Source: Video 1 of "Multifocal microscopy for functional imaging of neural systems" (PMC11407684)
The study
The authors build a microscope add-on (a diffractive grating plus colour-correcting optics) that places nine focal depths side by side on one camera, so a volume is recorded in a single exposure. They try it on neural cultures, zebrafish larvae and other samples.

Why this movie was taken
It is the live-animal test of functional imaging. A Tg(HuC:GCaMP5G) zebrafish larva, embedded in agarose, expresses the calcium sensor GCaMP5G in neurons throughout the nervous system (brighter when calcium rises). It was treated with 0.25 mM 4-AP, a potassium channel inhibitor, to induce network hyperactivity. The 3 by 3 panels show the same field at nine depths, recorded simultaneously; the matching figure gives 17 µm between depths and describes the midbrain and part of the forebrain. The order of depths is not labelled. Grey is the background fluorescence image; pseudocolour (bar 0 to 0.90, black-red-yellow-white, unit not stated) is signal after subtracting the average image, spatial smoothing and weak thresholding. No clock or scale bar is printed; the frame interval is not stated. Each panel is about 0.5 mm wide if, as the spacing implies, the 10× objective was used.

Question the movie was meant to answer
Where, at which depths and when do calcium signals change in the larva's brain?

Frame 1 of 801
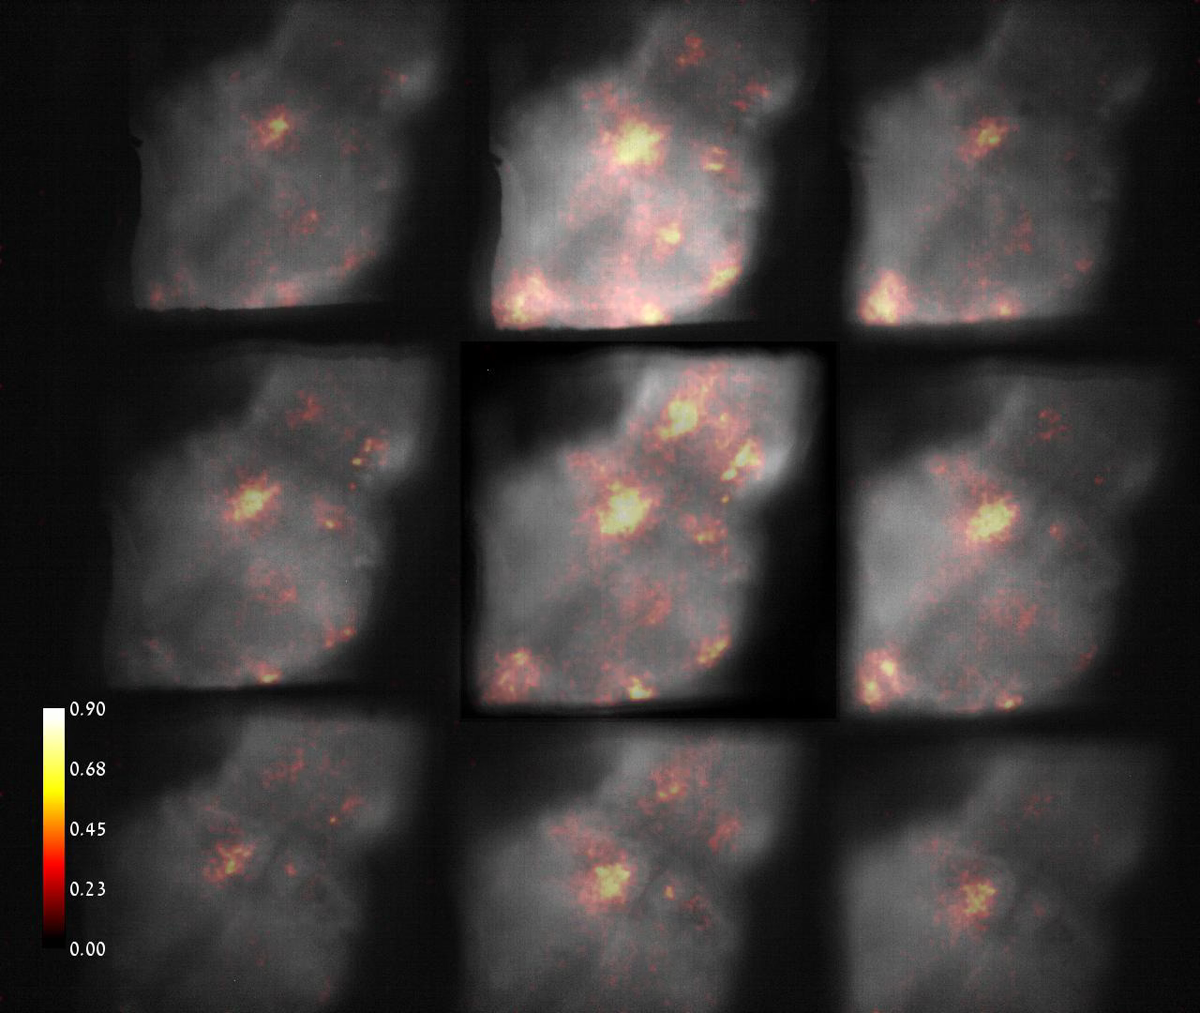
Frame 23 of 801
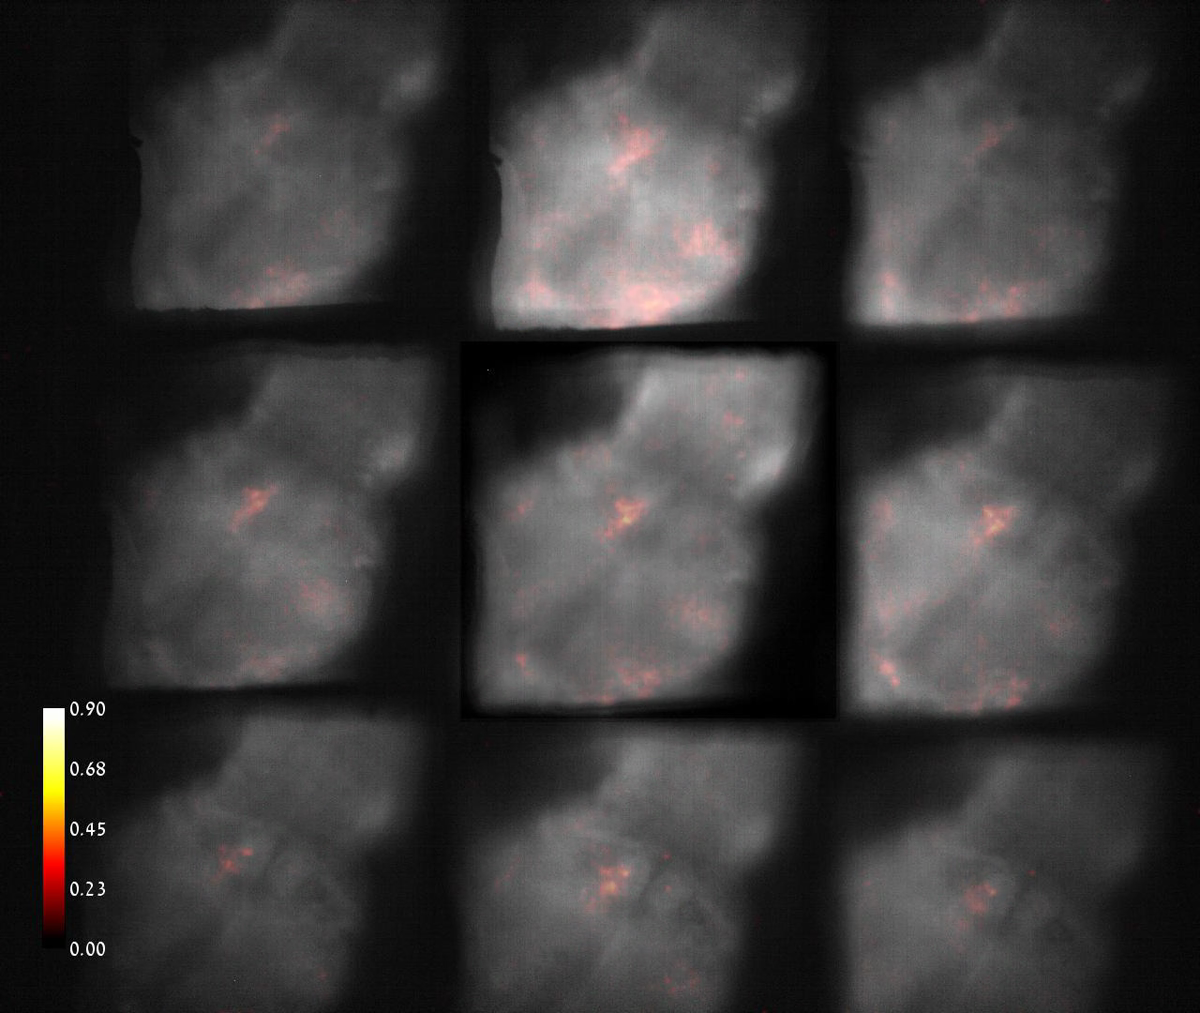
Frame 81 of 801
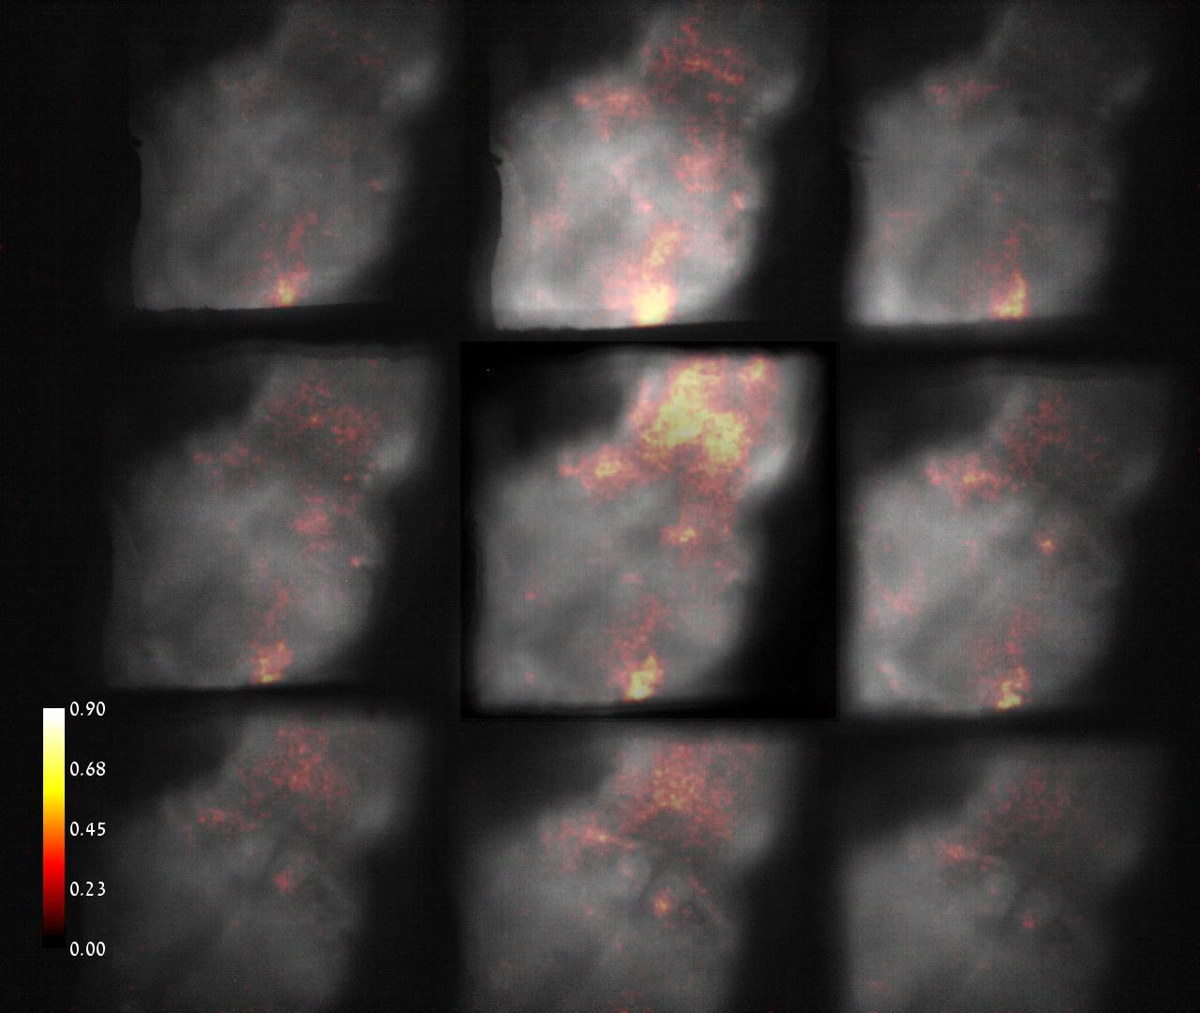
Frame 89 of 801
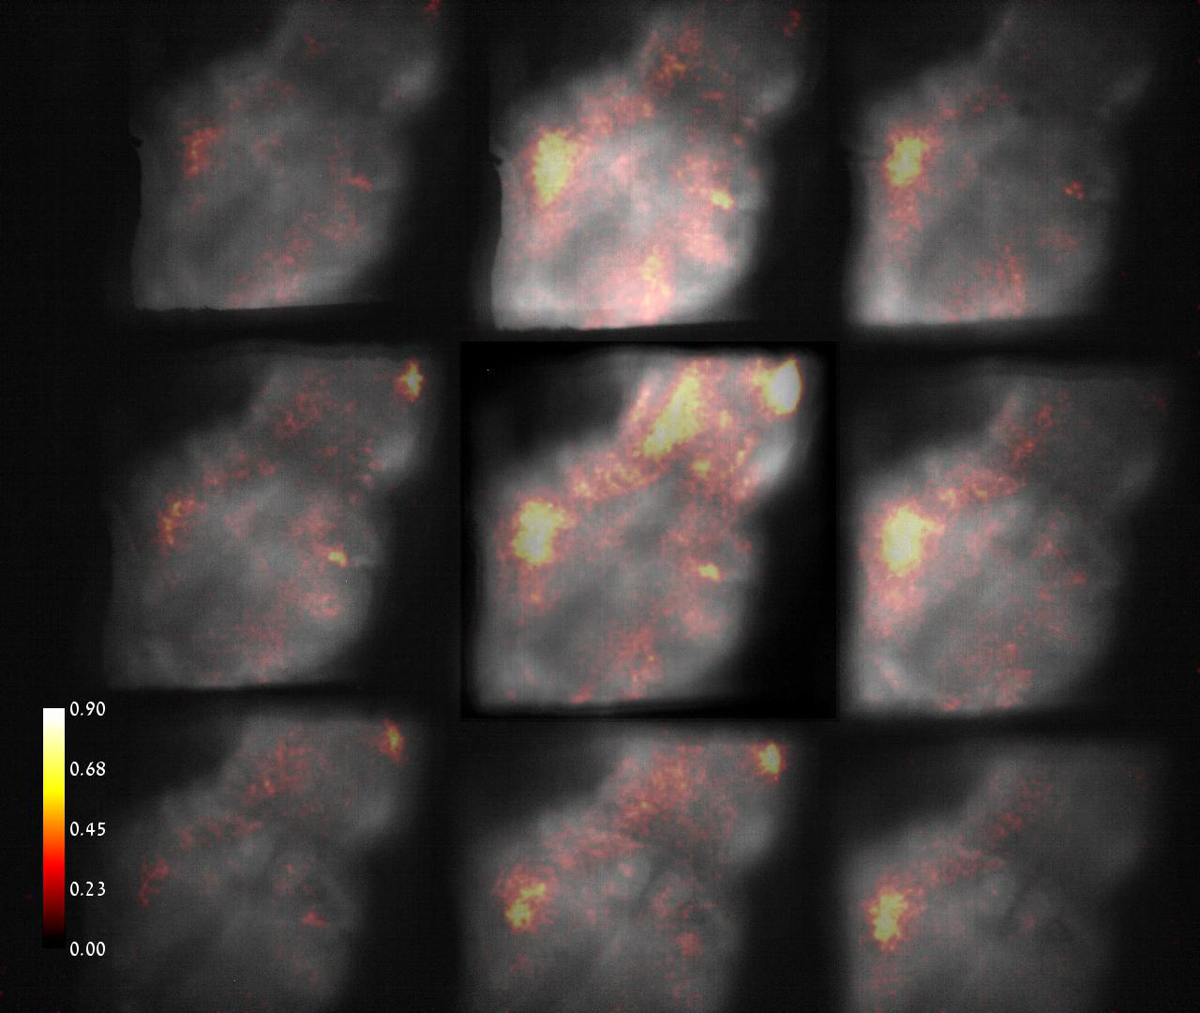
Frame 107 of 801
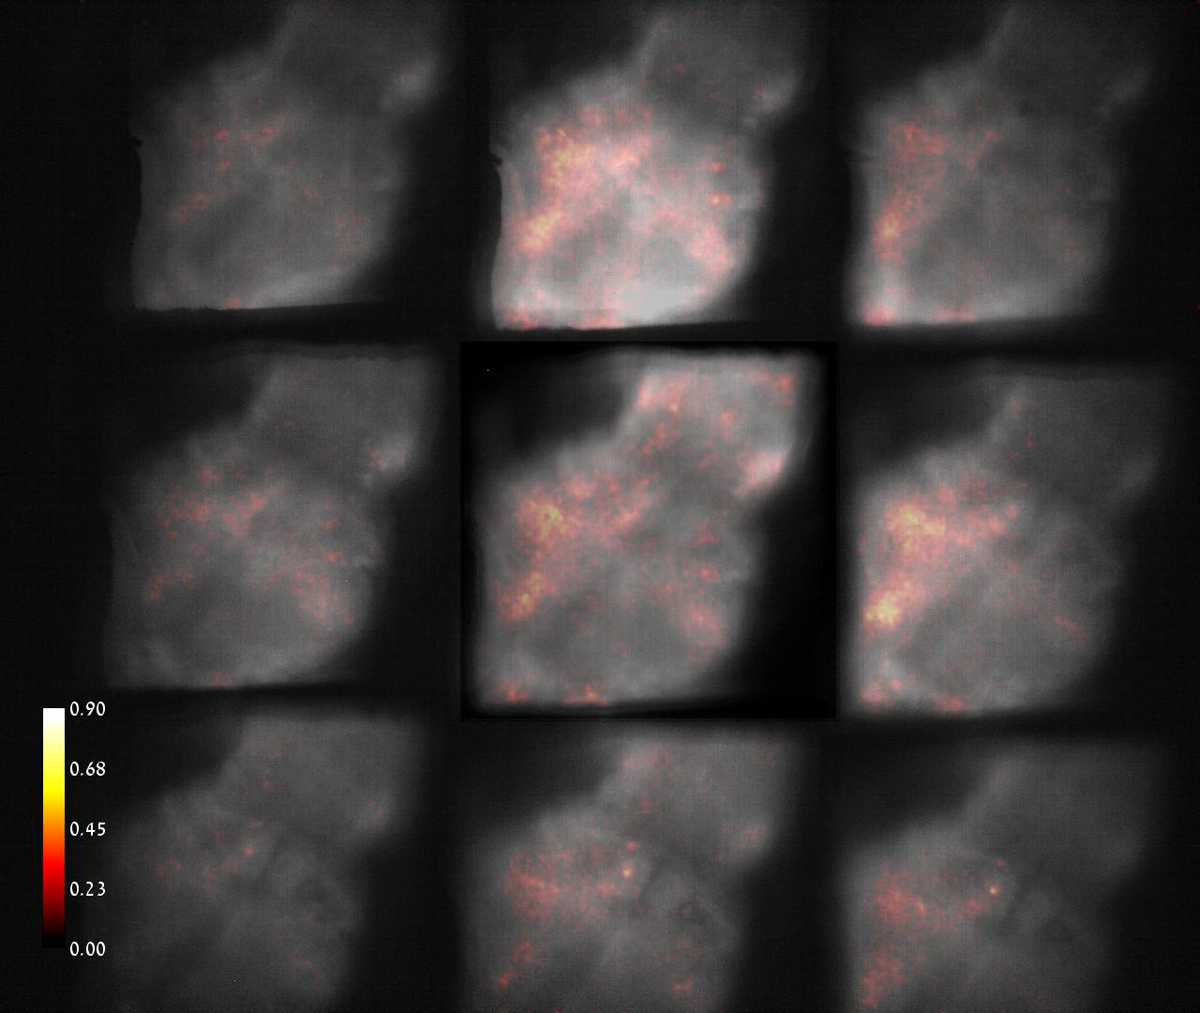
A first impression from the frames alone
Forebrain events tend to come in pairs, about 12 to 20 frames apart. Seen: forebrain calcium rises near 1 and 12, 67 and 81, 155 and 167, 249 and 263 (small rebound near 276), 349 and 365-371, 411 and 424, and 540 and 559. The second member may be larger or smaller than the first, so the pairing is not only a weak forerunner before a large burst. Inference: the first event may leave a window of raised excitability, for example residual presynaptic calcium or rebound after inhibition, that opens after a short refractory time and then closes. Known: 4-AP increases transmitter release, which could strengthen such a window. This would be a short time scale separate from the long lulls. Event picking was by eye, and the fifth burst had no visible forerunner.

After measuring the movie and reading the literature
Forebrain bursts look paired, but evidence is weak
In one drug-excited zebrafish larva the forebrain lights up in bursts that often come two at a time about 2.4–4.4 seconds apart, but the pairing depends on which small events are counted and a direct test found no clear rise in burst chance at that delay.

The forebrain of this 4-AP-treated larva shows repeated calcium bursts. The question was whether they come in pairs, as if one burst briefly primed the next. The test that could show priming from outside, evoking one event and probing the next, cannot be run here. The nearest test available came out against it: the chance of a new event 10-24 frames after the last was 0.8-1.9 times the later chance, p=0.08-0.53 across six thresholds.

The bursts themselves are real. All 14 claimed members, 7 of 7 pairs, exceed five quiet-noise SDs in both forebrain territories and in a second depth panel, although 67 and 249 are very weak on the right. Members are 12-22 frames apart, or 2.4-4.4 s taking 0.2 s per frame from the figure's axis.

The pairing is fragile. The reader left out a strong event near 197 and weaker ones near 49, 237, 275 and 391. At one intermediate threshold 14 of 16 events form 7 pairs. With weaker events included, groups become 2,2,2,1,4,5,1,2, which random bursts with a refractory gap give often (p=0.23). Correcting for the choice of threshold and gap, p is 0.009-0.04 with every event and 0.05-0.14 without the first, whose onset precedes the movie. The idea came from the same data, so these values flatter it. Interval variability and autocorrelation give no support. In favour, three tectal patches run through the same detector show no comparable pairing. A strict doublet rule would probably have been caught, but not one that works half the time.

Another reading gained ground. Nine of 16 forebrain onsets fall within 4 frames of an onset in the lower tectal patch, against 3.6 expected, and no circular shift matched it. Other patches alone were not significant, 16 comparisons were made, and direction is unknown. So some members may be part of wider activity. Second members are larger four times and smaller three.

The paper plots some of these peaks in Fig. 3b, near 82/85 and 108/112 s, without remark; its box lies just behind the forebrain. Grouped population bursts are known from cortical cultures, and larger, sparser bursts from 4-AP zebrafish. No forebrain doublets turned up in searches 15-17, 21, 22, 27 and 28.

I commit to irregular, loosely grouped bursts with a refractory gap. A preferred doublet delay remains possible at about 12%. One larva was counted. Deciding needs longer raw recordings from several fish, with the threshold fixed beforehand.

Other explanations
1) Shared activity or common drive with the midbrain (about 25%, can coexist). FOR: 9 of 16 forebrain onsets fall within 4 frames of an onset in the lower tectal patch, against 3.6 expected, none of 270 circular shifts as high; any of three tectal patches within 8 frames: 14 of 16 against 10.6, p=0.03. At 67 and 249 the left territory rises strongly (24, 18.6 units) and the right barely (2.9, 1.2) while the lower tectal patch is active (126, 36). AGAINST: right-edge and left tectal patches alone are not significant for 16 events (p=0.11-0.56); 16 comparisons were made and activity declines over the movie; 2 of 7 first members lack a tectal onset nearby; tectal patches do not themselves pair. Direction is unknown.
2) True doublets from a raised-excitability window (about 12%). FOR: 7 pairs of 16 events, clear troughs. AGAINST: hazard test not significant; groups of 3-5 at low threshold; p=0.05-0.14 without the truncated event; maps within pairs little more alike than other pairs (r 0.58 against 0.48); second member larger in 4 pairs, smaller in 3. My pair-count test has 84-98% power if 80-100% of triggers make doublets, 34% at 50%, so occasional doublets are not excluded.
3) Display, movement or compression artefact (<5%). FOR: overlay is thresholded and only positive. AGAINST: region-specific signals seen in two panels, 14 of 14 members. The fixed background means movement cannot be checked.

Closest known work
NEAREST: PMC3795681 (opened, passages): cultured cortical network spikes come in series with short (about 1 s) intervals and long silences, attributed to synaptic facilitation with depression and adaptation; long intervals fit Poisson with refractory period. Same: grouped population bursts and the proposed mechanism. Differs: culture, GABA-A block, series rather than pairs, shorter spacing. Left as new: only a possible 2.4-4.4 s pair spacing in a live 4-AP forebrain, in one larva and not established.
PMC5529444 (opened, passages): larval zebrafish in 0.25-1 mM 4-AP, 45 regions; larger, longer, less frequent bursts, pallium among the most raised, peak separation measured. Same: drug, animal, bursts. Differs: mean separation only; no pairing in passages read; analysis counted peaks over about 1.9 s, coarse for this interval.
PMC6424556 (opened, passages): 4 mM 4-AP gives frequent, short, low-amplitude events in cerebellum and hindbrain only; seizure events start in telencephalon under PTZ. Differs: dose, region, no pairing.
PMC8184515 (opened, passages): cascades between seizures in stxbp1b mutants; no doublets in passages read.
Searches 15-17, 21, 22, 27, 28 found no report of forebrain doublets in 4-AP zebrafish.

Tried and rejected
Red-minus-blue as signal: white overlay cancels it and makes false dips in the largest bursts. CV, autocorrelation and hazard as evidence for pairing: none supports it. Single nominal p-values: replaced by a search-corrected test with shuffled amplitudes. Spatial similarity of members: little difference. Fig. 3b red box: not reproduced at its drawn position. Not possible here: evoked-excitability probe, untreated control, second fish, raw unthresholded traces.

